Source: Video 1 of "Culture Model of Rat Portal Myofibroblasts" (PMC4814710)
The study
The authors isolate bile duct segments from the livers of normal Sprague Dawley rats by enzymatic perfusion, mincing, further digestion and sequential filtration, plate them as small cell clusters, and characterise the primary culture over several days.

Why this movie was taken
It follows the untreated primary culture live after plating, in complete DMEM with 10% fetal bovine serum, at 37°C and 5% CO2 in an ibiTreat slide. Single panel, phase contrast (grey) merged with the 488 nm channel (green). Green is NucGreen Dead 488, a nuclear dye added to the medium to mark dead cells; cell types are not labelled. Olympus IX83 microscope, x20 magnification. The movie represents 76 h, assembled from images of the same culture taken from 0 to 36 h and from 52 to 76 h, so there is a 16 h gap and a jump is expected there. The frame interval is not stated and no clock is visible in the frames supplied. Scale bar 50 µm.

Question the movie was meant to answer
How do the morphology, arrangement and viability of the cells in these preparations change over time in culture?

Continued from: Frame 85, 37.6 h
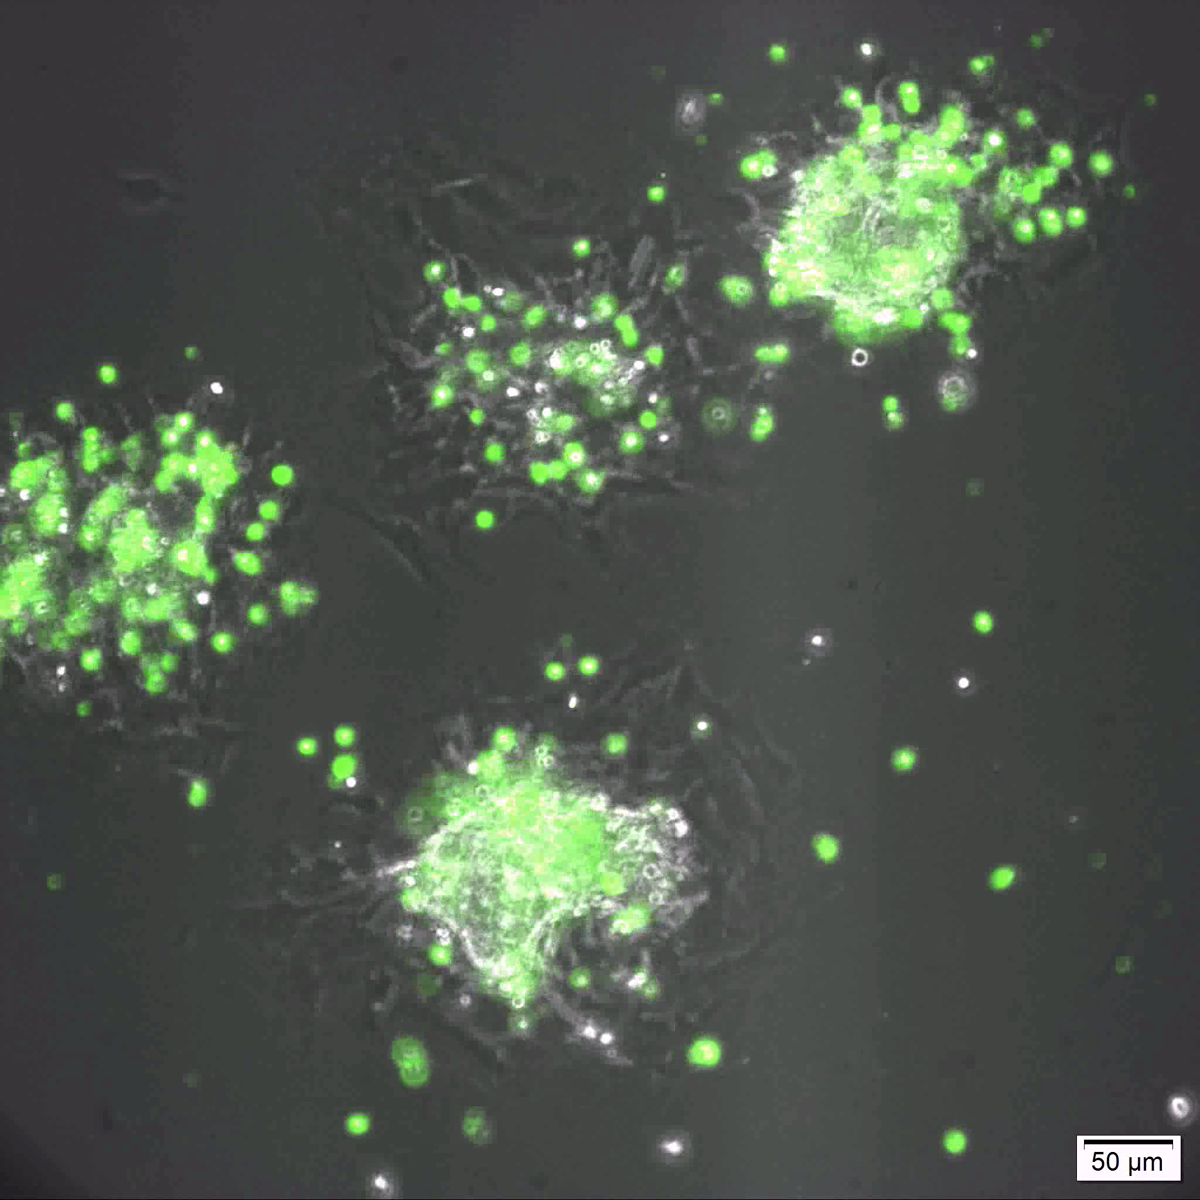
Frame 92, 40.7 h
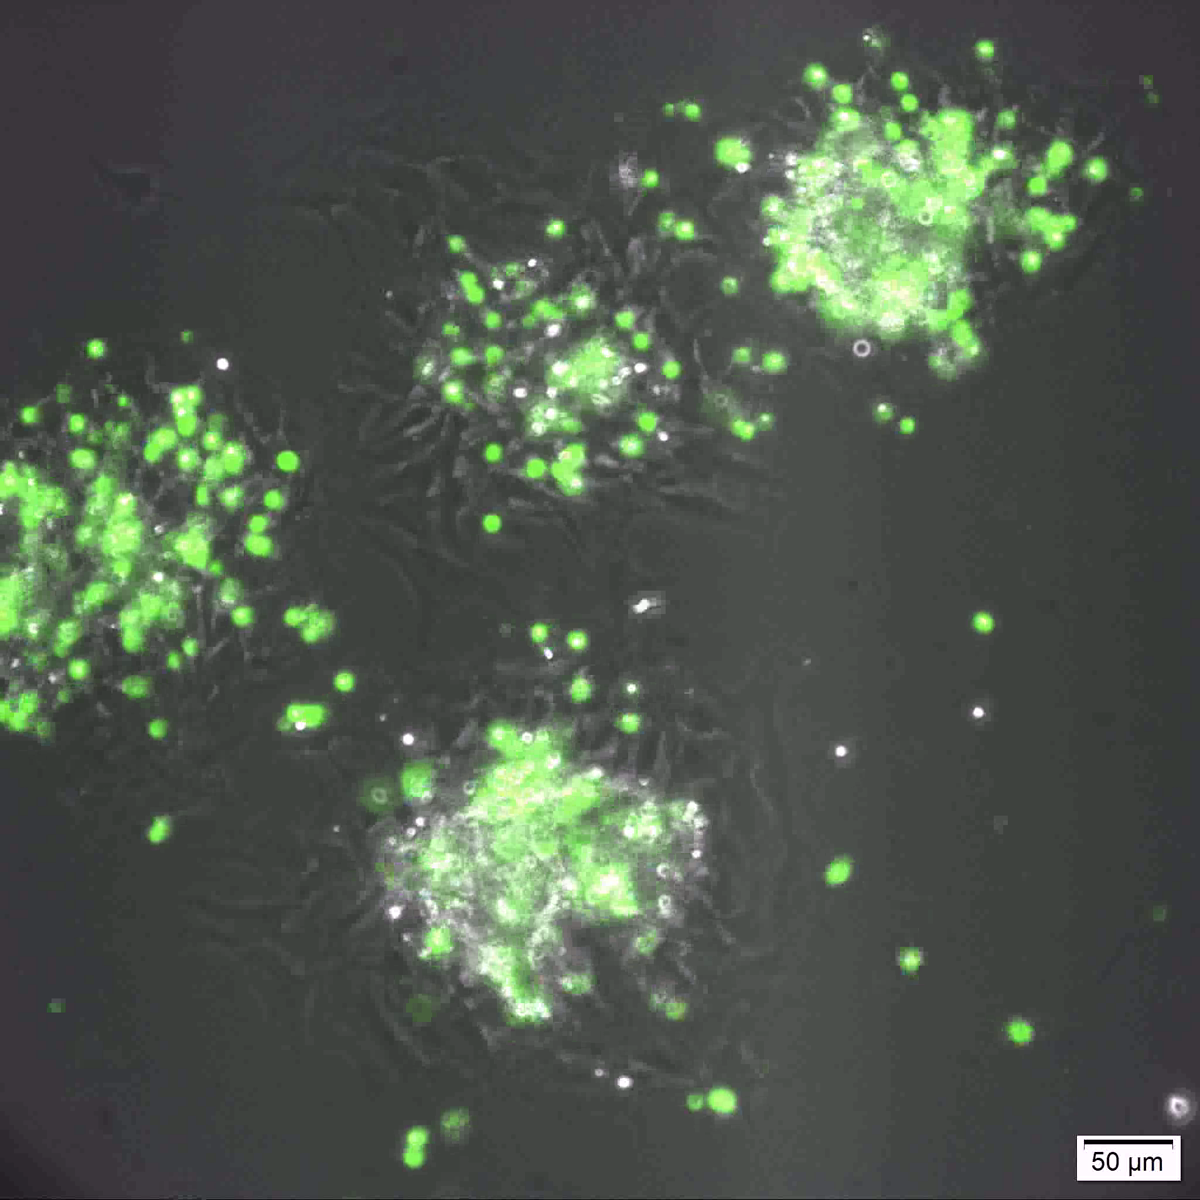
The living outgrowth keeps spreading, and the adhesions holding the mounds are being remodelled rather than simply tightening. The lower cluster's taut left-hand process shortens by 38.4 h and is gone by 39.3 h, leaving a rounder, rougher margin on that side. It probably detached or was absorbed as neighbouring cells spread and took up the load. The lower-right bay persists, so tension has not eased everywhere. Around this cluster, elongated cells lie in a broad, loose halo, some curving parallel to its edge.

The central cluster sends a fan of spindle-shaped cells toward the left cluster, clearest from 39.8 h, although sharper focus may exaggerate the gain. The gap between them narrows without clear contact. The left cluster's dead cells keep separating, and the upper-right core, previously compact, begins to break into discrete NucGreen-marked cells, so it too is probably flattening. Gathering occurs as well: three loose dead cells between the left and lower clusters are drawn into one clump by about 38.5 h, and a dense labelled core persists on one side of the central cluster while its other dead cells disperse. NucGreen shows no clear new wave of death; mostly, already dead cells are being redistributed. Still no cobblestone sheet has formed.

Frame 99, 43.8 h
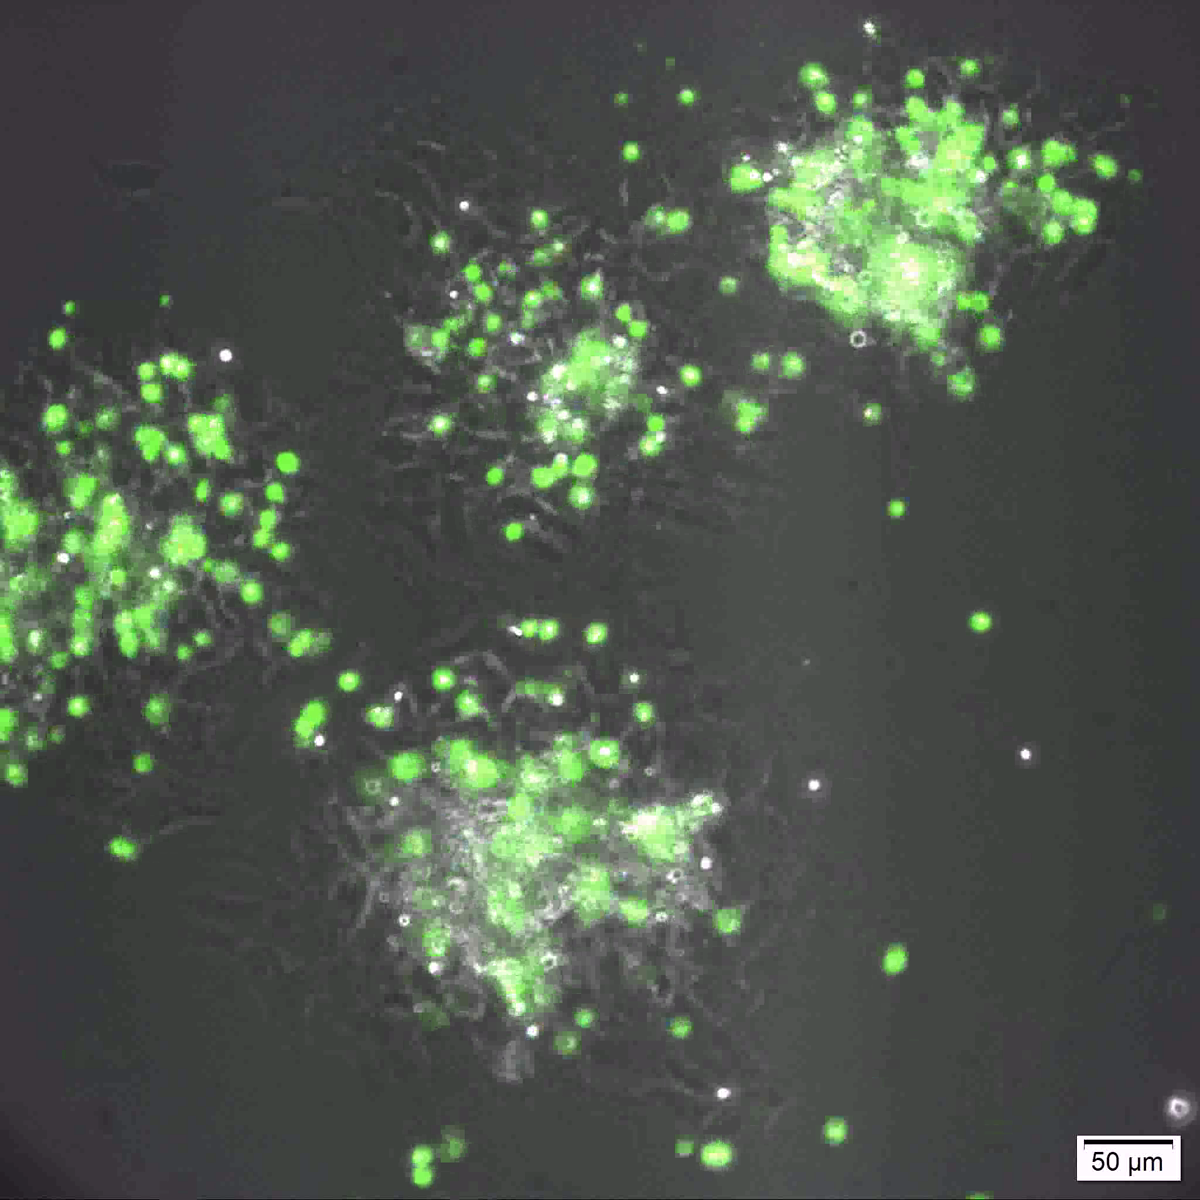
The lower cluster, the most cohesive mound so far, is now opening along its upper side as living cells spread out from it. Its NucGreen-marked cap starts to break into separate cells around 41.6–42.0 h. By 42.9 h branched, dye-excluding processes lie among and beyond them, and by 43.8 h they form a loose fringe facing the other clusters. Dead cells occupy this fringe too, probably carried by the living cells. The cluster's left half now shows more textured, dye-excluding material between marked cells, so its heavy label had also masked survivors. The lower-right bay stays open, though thin material lies around it.

In the left and central clusters, dead cells keep separating, some gathering into small clumps, perhaps collected by moving cells beneath. The central fan makes no clear further advance. The upper-right cluster loosens at its edges, but its lower core remains packed, so flattening there is slow. NucGreen again redistributes without an obvious new wave of death, and the outgrowths still form no continuous epithelium.

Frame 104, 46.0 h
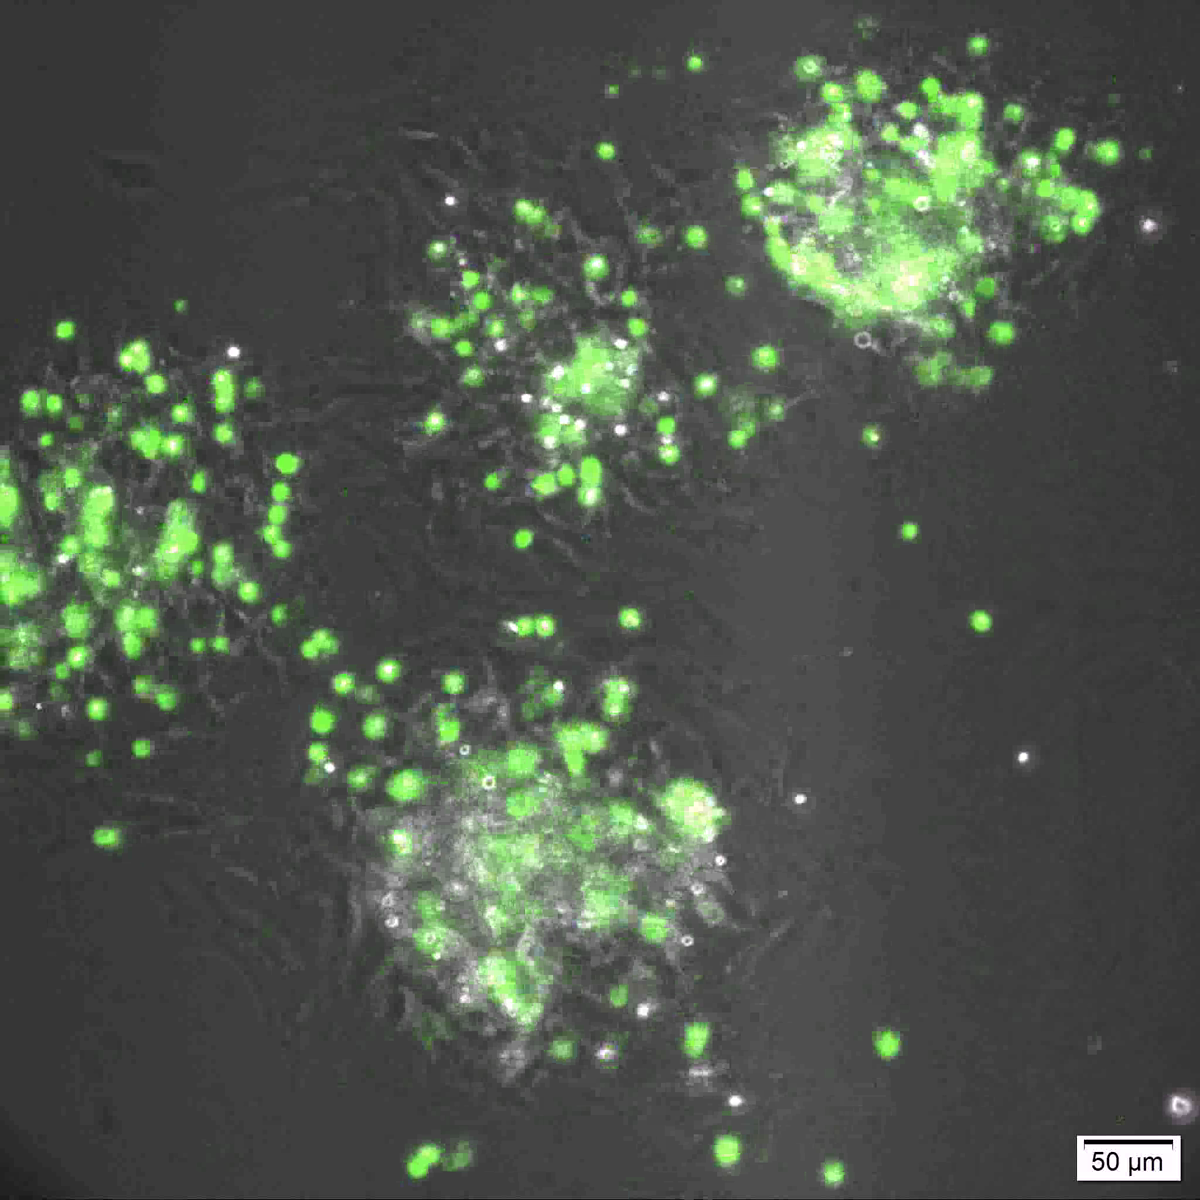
Living cells around the lower cluster are still spreading and seem to carry its dead cells toward the left cluster. A NucGreen-marked pair at its upper-left edge separates by 44.7 h, and its neighbours space out into a fringe. Only a short gap now divides this fringe from the dead cells trailing off the left cluster. Faint spindle-shaped cells also occupy the ground between clusters, so the living fronts probably extend beyond the dead ones, but I cannot see junctions between them.

Local gathering opposes this dispersal. The lower cluster's ragged right-hand lobe rounds into a compact, labelled ball, and the upper-right core draws in its lower edge to a smooth arc while dye-excluding texture becomes clearer inside. Contractile living cells could be gathering dead cells there, although detachment or refocusing could contribute. The left and central clusters change little, and there is no clear new wave of death or cobblestone epithelium.

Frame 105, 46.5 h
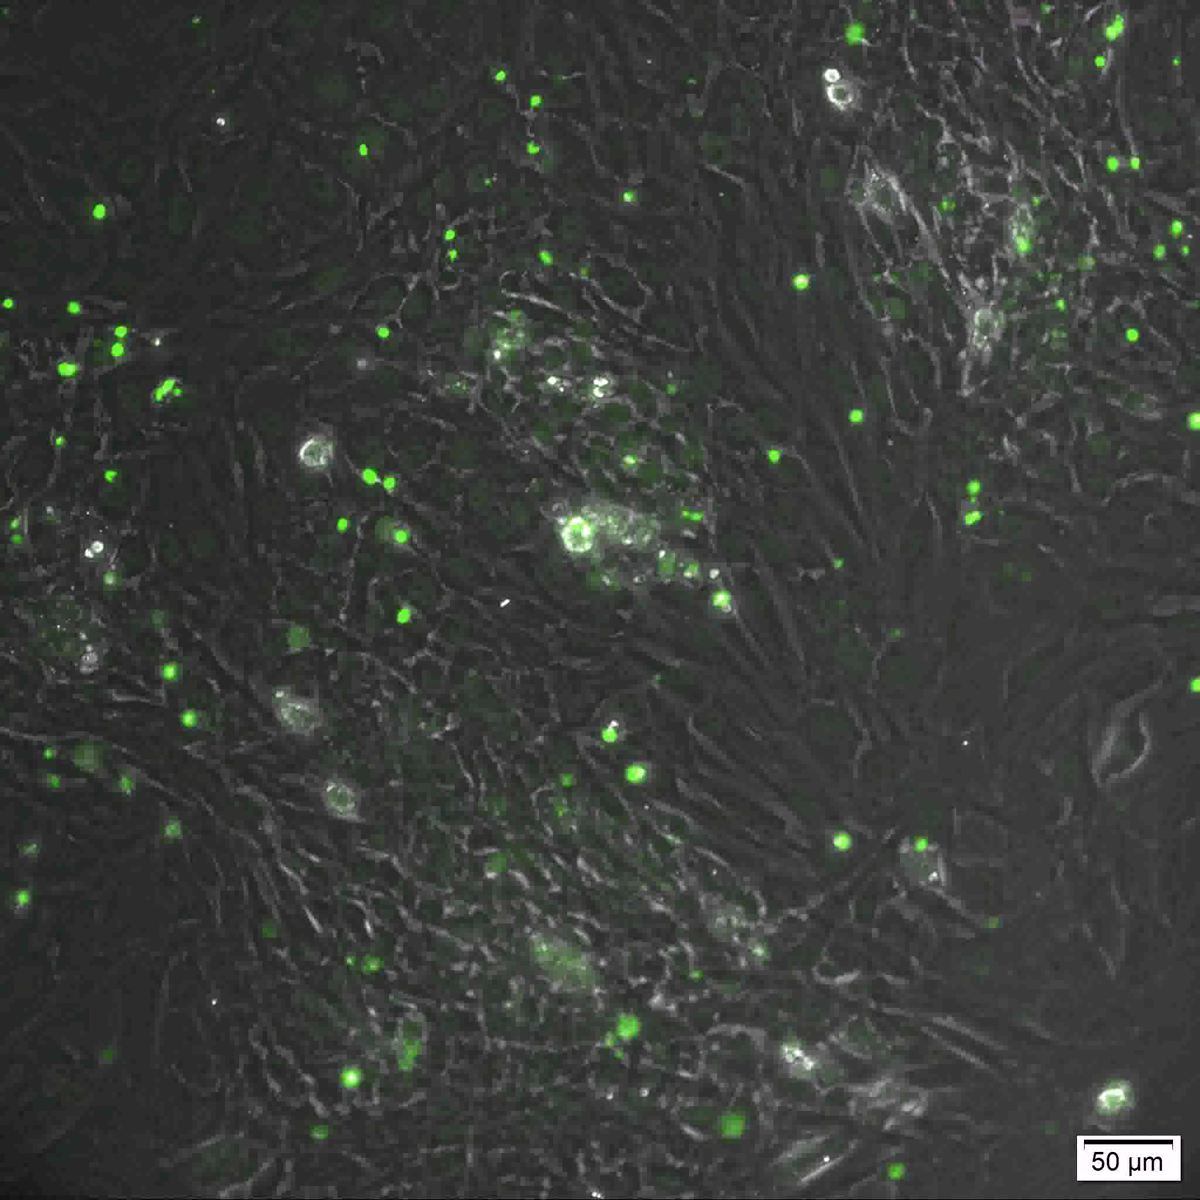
The survivors have built a nearly continuous living layer, and the four mounds have flattened into it. This is the recording gap, so about 16 h passed unseen: earlier labels ran late by up to 10 h, and 46.5 h here is really about 52 h in culture. Dye-excluding cells now cover almost all the formerly bare ground. Spreading and migration must contribute, and division probably does too, though none was seen.

Two arrangements now coexist. Long, parallel spindle cells stream between the former clusters, suggesting fibroblast-like cells aligning as they crowd. Near the central cluster, smaller rounded-to-polygonal outlines pack closely, the first hint of epithelial organisation, perhaps cholangiocytes, but unconfirmed without markers.

NucGreen-marked cells are far fewer and scattered: countable bodies fall from more than 300 to about 100, and labelled area by almost 90%. Dead cells cannot regain membrane integrity, so most probably detached, were washed away in a medium change, or were engulfed or degraded; the illumination changed across the gap, which could exaggerate the drop. Many cells in the layer also carry a disc of very faint signal, far below that of the dead, perhaps slow dye entry or background. A few round, refractile cells could be dividing or detaching.

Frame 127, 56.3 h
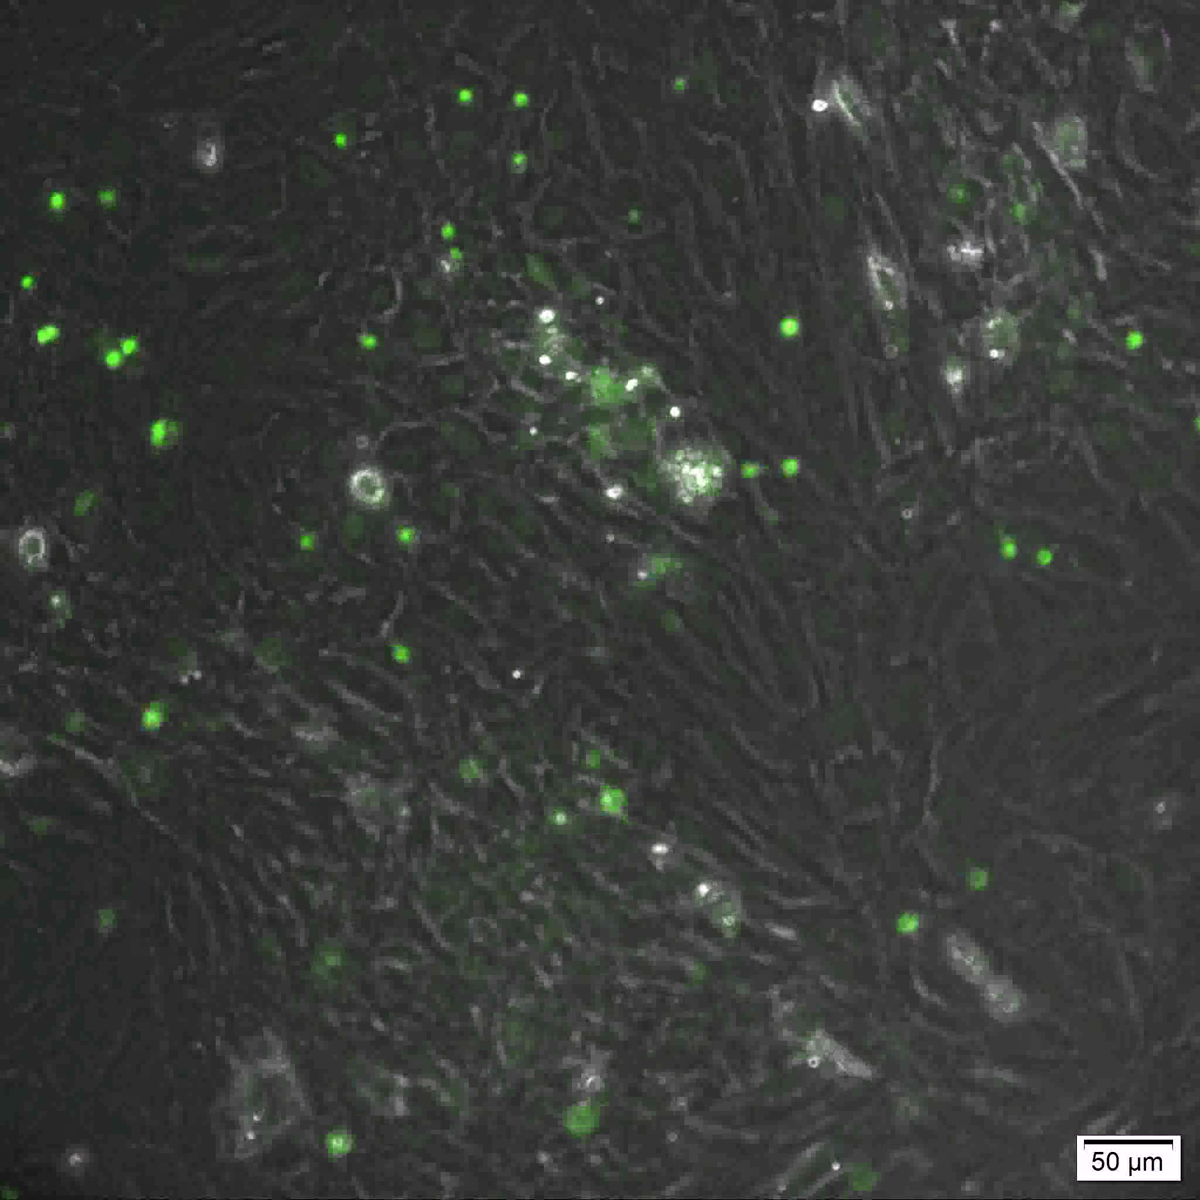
The living layer holds and is clearing its dead. Countable NucGreen-marked bodies fall from about 100 to 40, mostly by 51 h, with no new wave of death. Left of the central cluster, a large rounded cell meets a marked pair by 48.3 h and spreads over it by 49.6 h. The label then lies inside its edge, fades to background by 55.4 h, while free dead cells beside it stay nearly as bright. Bleaching therefore cannot explain the loss; engulfment and digestion fit best. A Kupffer-type macrophage is likely, though non-professional phagocytes such as epidermal cells also clear corpses (PMC10153301). A granular, label-containing cell beside the central cluster travels about 60 µm after 51.4 h, while the nearby trail of fragments disperses; it may also be a phagocyte.

Some survivors divide. Near the lower-right margin a cell rounds up at 55.0 h, becomes two-lobed at 55.4 h and is two separate, dye-excluding cells by 56.3 h. Between the left and lower clusters, a rounded cell likewise turns into two equal refractile spheres by 48.3 h, a probable division.

Spindle cells stay aligned without a clear further gain. The polygonal packing near the central cluster grows less distinct, but fine detail softens across the whole field, so its loss is uncertain.

